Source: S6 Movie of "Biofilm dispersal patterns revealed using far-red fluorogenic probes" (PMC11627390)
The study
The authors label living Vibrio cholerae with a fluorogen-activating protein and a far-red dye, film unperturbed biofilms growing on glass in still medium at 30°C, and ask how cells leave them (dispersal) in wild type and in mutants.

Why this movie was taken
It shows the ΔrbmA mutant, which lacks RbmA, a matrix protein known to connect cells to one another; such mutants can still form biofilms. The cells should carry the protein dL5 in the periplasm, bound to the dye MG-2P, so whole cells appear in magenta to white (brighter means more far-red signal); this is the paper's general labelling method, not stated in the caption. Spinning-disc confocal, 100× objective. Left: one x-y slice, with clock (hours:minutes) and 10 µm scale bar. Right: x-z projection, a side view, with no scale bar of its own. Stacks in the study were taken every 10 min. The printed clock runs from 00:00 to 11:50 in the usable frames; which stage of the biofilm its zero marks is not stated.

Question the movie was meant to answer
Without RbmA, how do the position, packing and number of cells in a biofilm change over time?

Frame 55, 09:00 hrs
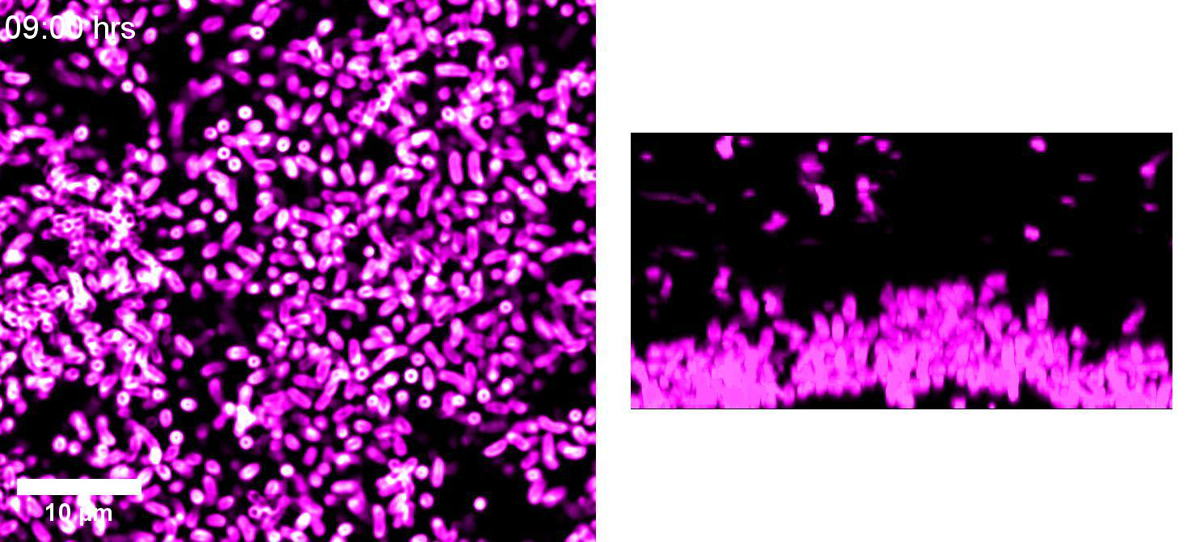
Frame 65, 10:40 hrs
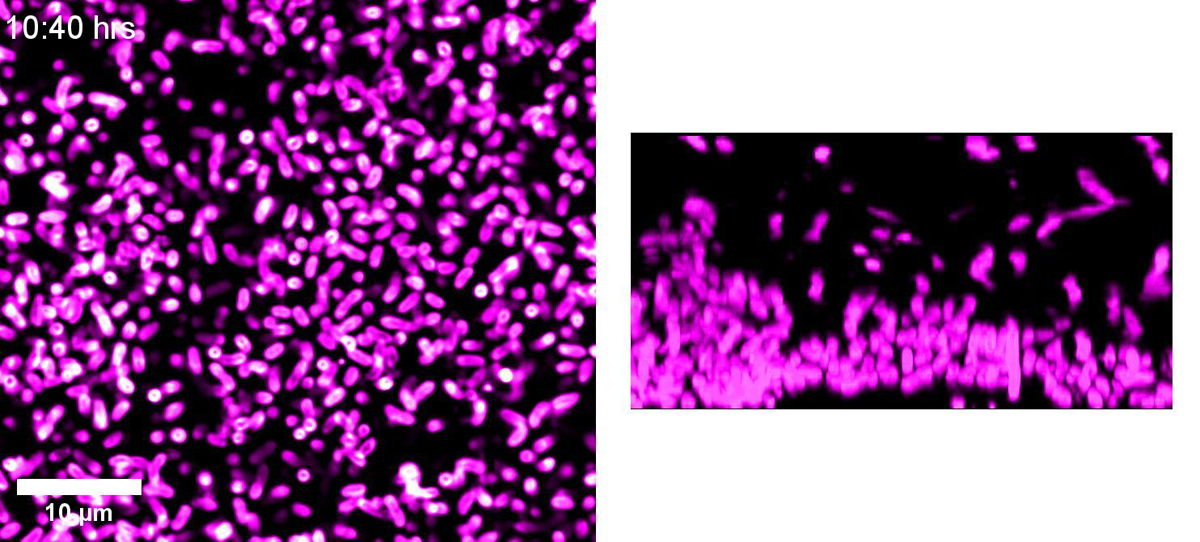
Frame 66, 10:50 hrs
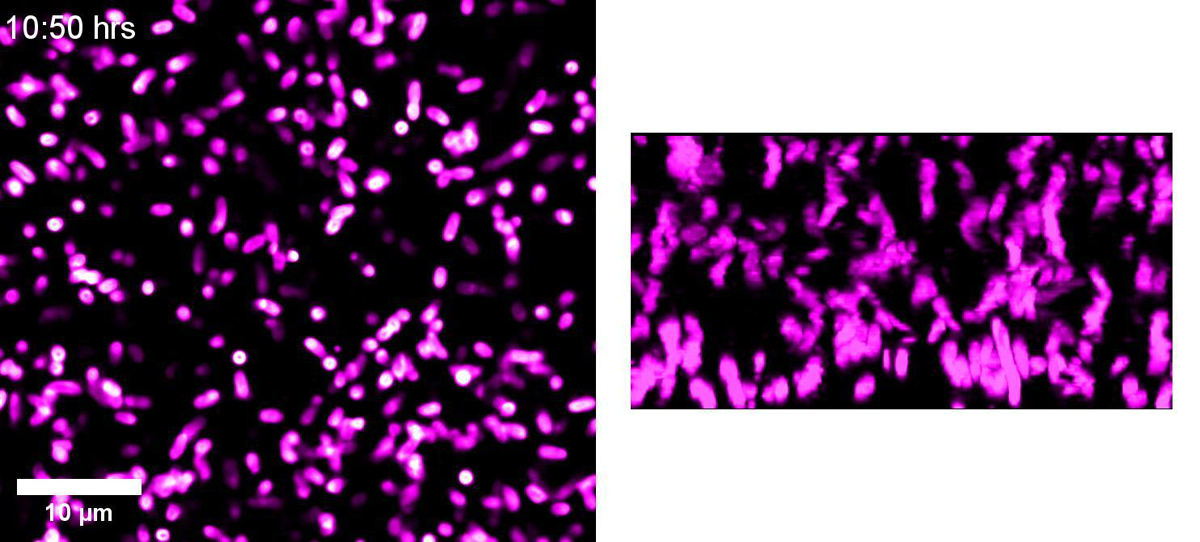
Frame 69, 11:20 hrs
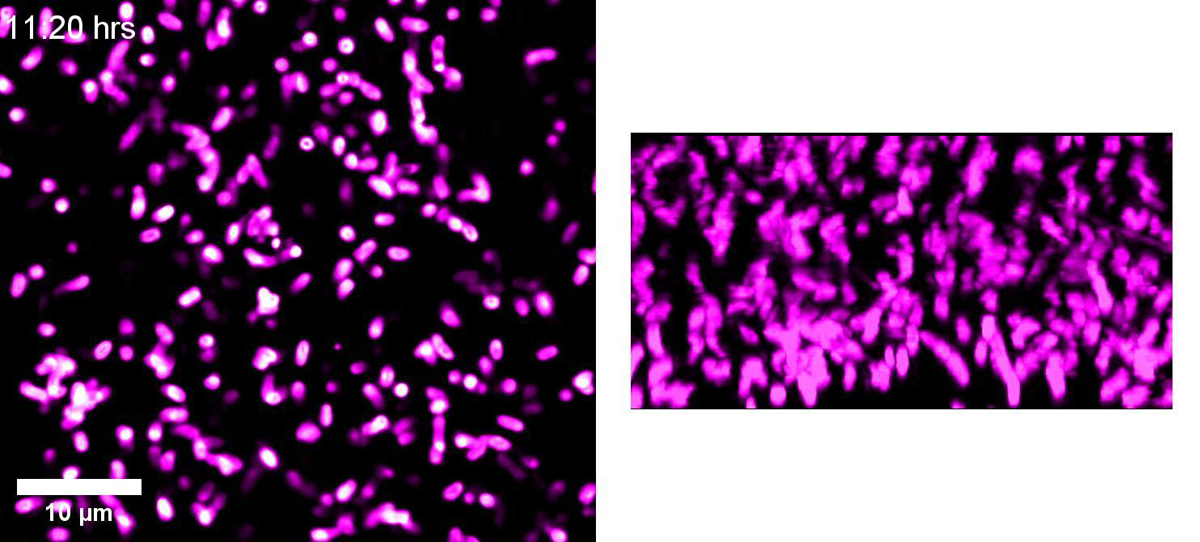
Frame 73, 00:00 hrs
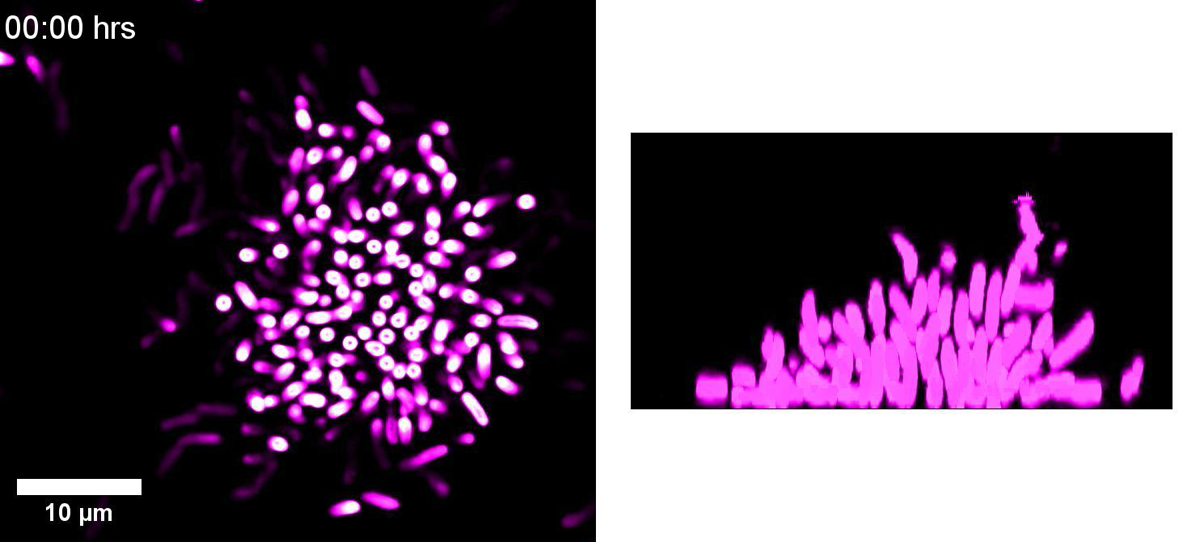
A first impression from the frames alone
Swimming streaks vanish and the mound fails in the same step, so one physiological trigger may act on both. Seen: short streaks become more plentiful in the medium up to 10:40. At 10:50 wavy upright columns replace them while mound and lawn come apart. Known from the companion movies described in the notes: the medium switches abruptly in other strains too, but their cores stay. Inference: a threshold such as oxygen or energy running out could stop flagellar motors across the field at once. Without RbmA, the same drop could remove the last active hold. Alternatively, a dense layer of swimmers higher in the still medium could sink when swimming stops, and the resulting slow flow could tear a weak mound while sparing RbmA-tied cores. That would make the fluid disturbance part of the biology rather than an accident.

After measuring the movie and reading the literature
RbmA-lacking biofilm collapses as its medium changes
In one movie of one cholera biofilm lacking the linking protein RbmA, the biofilm fell apart within 10 to 20 minutes of a change in the surrounding free cells that looks like loss of swimming; the free cells changed in the four companion strains too, but those biofilm cores stayed in place.

The causal claim is untested: swimming speed, oxygen, beads and repeat ΔrbmA wells with the medium kept are all missing, and there is one ΔrbmA movie, looped four times.

What is seen is still striking. Without RbmA the bright area of the horizontal slice stays near 0.56 for 2.5 hours, then falls to 0.46 at 10:40 and 0.22 at 10:50. After that step cells overlap earlier positions no better than chance, losses are equal left and right, and side-view signal moves from the bottom to the top. An upright cell at the base persists without sideways shift, so a stage bump or splice is unlikely.

The medium changes in the same interval. Its occupancy steps up in all five side-view movies, at 9:20 to 10:50 on each clock. In wild type, ΔcheY and ΔlapG, thin single-slice streaks become objects spanning many slices within one or two frames. The simplest reading is that swimming stops; this is inferred. The ΔrbmB run lengths after the switch were not obtained. In ΔrbmA itself the change in shape is weak, and some columns are probably released biofilm cells.

None of the four companion cores collapses or shifts, although the ΔlapG core dims and loosens slightly and the wild-type core thins slightly.

Timing is close but not exact. ΔrbmA thinning starts at 10:40, a frame before the medium measure changes, so the coincidence holds only to 10-20 minutes. A shared trigger remains plausible, but two separate late events, or collapse itself filling the medium, would look similar. Earlier work counts against motor arrest as the direct cause: phenamil reduced wild-type dispersal. Flow from sinking swimmers has little support, though wild-type medium does empty for one frame before its switch.

The source paper already reports the collapse: all five ΔrbmA replicates drop in 10-30 minutes about 7 hours into dispersal. It attributes this to missing RbmA links, offers no trigger, removes planktonic cells by computation and, in the passages read, does not mention the medium. Two of five wild-type curves kink near 6.9 hours; three do not. Limited searches found no report of the pairing.

What is left as new is small: a late change in the free cells, seen in five movies, that overlaps the known ΔrbmA collapse once. The authors' raw stacks of all five replicates could show whether the order is fixed.

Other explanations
1. Two late events that roughly coincide: ΔrbmA dispersal reaches completion while the medium runs down independently. FOR: flattening for hours, thinning at frame 65 before the medium step, n = 1. AGAINST: main drop lies in the switch interval. 30%.

2. Collapse itself makes the columns: released cells fill the field. FOR: xz total conserved while bottom loses and top gains; thinning leads; weak prior streaks. AGAINST: occupancy step in four strains without collapse. 15% as whole story, probably a contributor.

3. Sinking swimmers drive a flow that tears a weak mound. FOR: WT medium nearly empties for one frame before it fills (0.044), unexplained. AGAINST: even loss left and right, no common lateral shift of base cells, lower view loses signal while upper gains. No beads. 10%.

4. Bump, plate disturbance, focus or splice. FOR: switch clocks cluster (9:20-9:40 and 10:40-10:50) and run records are not given; 6 px vertical shift at the base patch. AGAINST: same base cell persists; companion cores move 0-1 px. 5%.

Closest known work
Nearest: PMC11627390 (opened; source) states and plots the rapid ΔrbmA loss. Left as new: only that the free cells change in the same 10-20 min, and that a similar medium step occurs in four other strains whose cores stay.
PMC7768729 (opened in part): phenamil, a Na+ motor blocker, gives WT a dispersal defect like ΔcheY3; links motility to dispersal with opposite sign; the passages read did not test ΔrbmA.
Abstracts only: PMC6424402 (gamma-proteobacteria eject polar flagella when nutrients run out) could explain a late halt; PMC8088521 and PMC13079933 (pH, light and V. cholerae swimming speed); PMC7898620 (RbmA self-cleavage), which cannot explain an event without RbmA.
Motility arrest on oxygen exhaustion is recalled knowledge; no direct paper was retrieved.

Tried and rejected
Whole-panel phase correlation at frame 66 gave meaningless large shifts; replaced by patch matching and retention against shifted-image chance. Side-strip occupancy picked frame 51 in ΔrbmA (one passing cluster); replaced by a mask of previously dark medium. Fixed-lag autocorrelation did not separate before from after; run lengths did in WT, ΔcheY and ΔlapG, weakly in ΔrbmA. Core tracking in ΔrbmA landed on the left clump and was poor even before the event (NCC 0.32-0.40), so it is not evidence of collapse. 'Companion cores are untouched' was narrowed: ΔlapG core NCC fell 0.91 to 0.84 and bright area 0.78 to 0.70 over the switch, and WT bright area fell 0.57 to 0.53, with no displacement. 'Streaks became more plentiful up to 10:40' was not supported over frames 58-65.

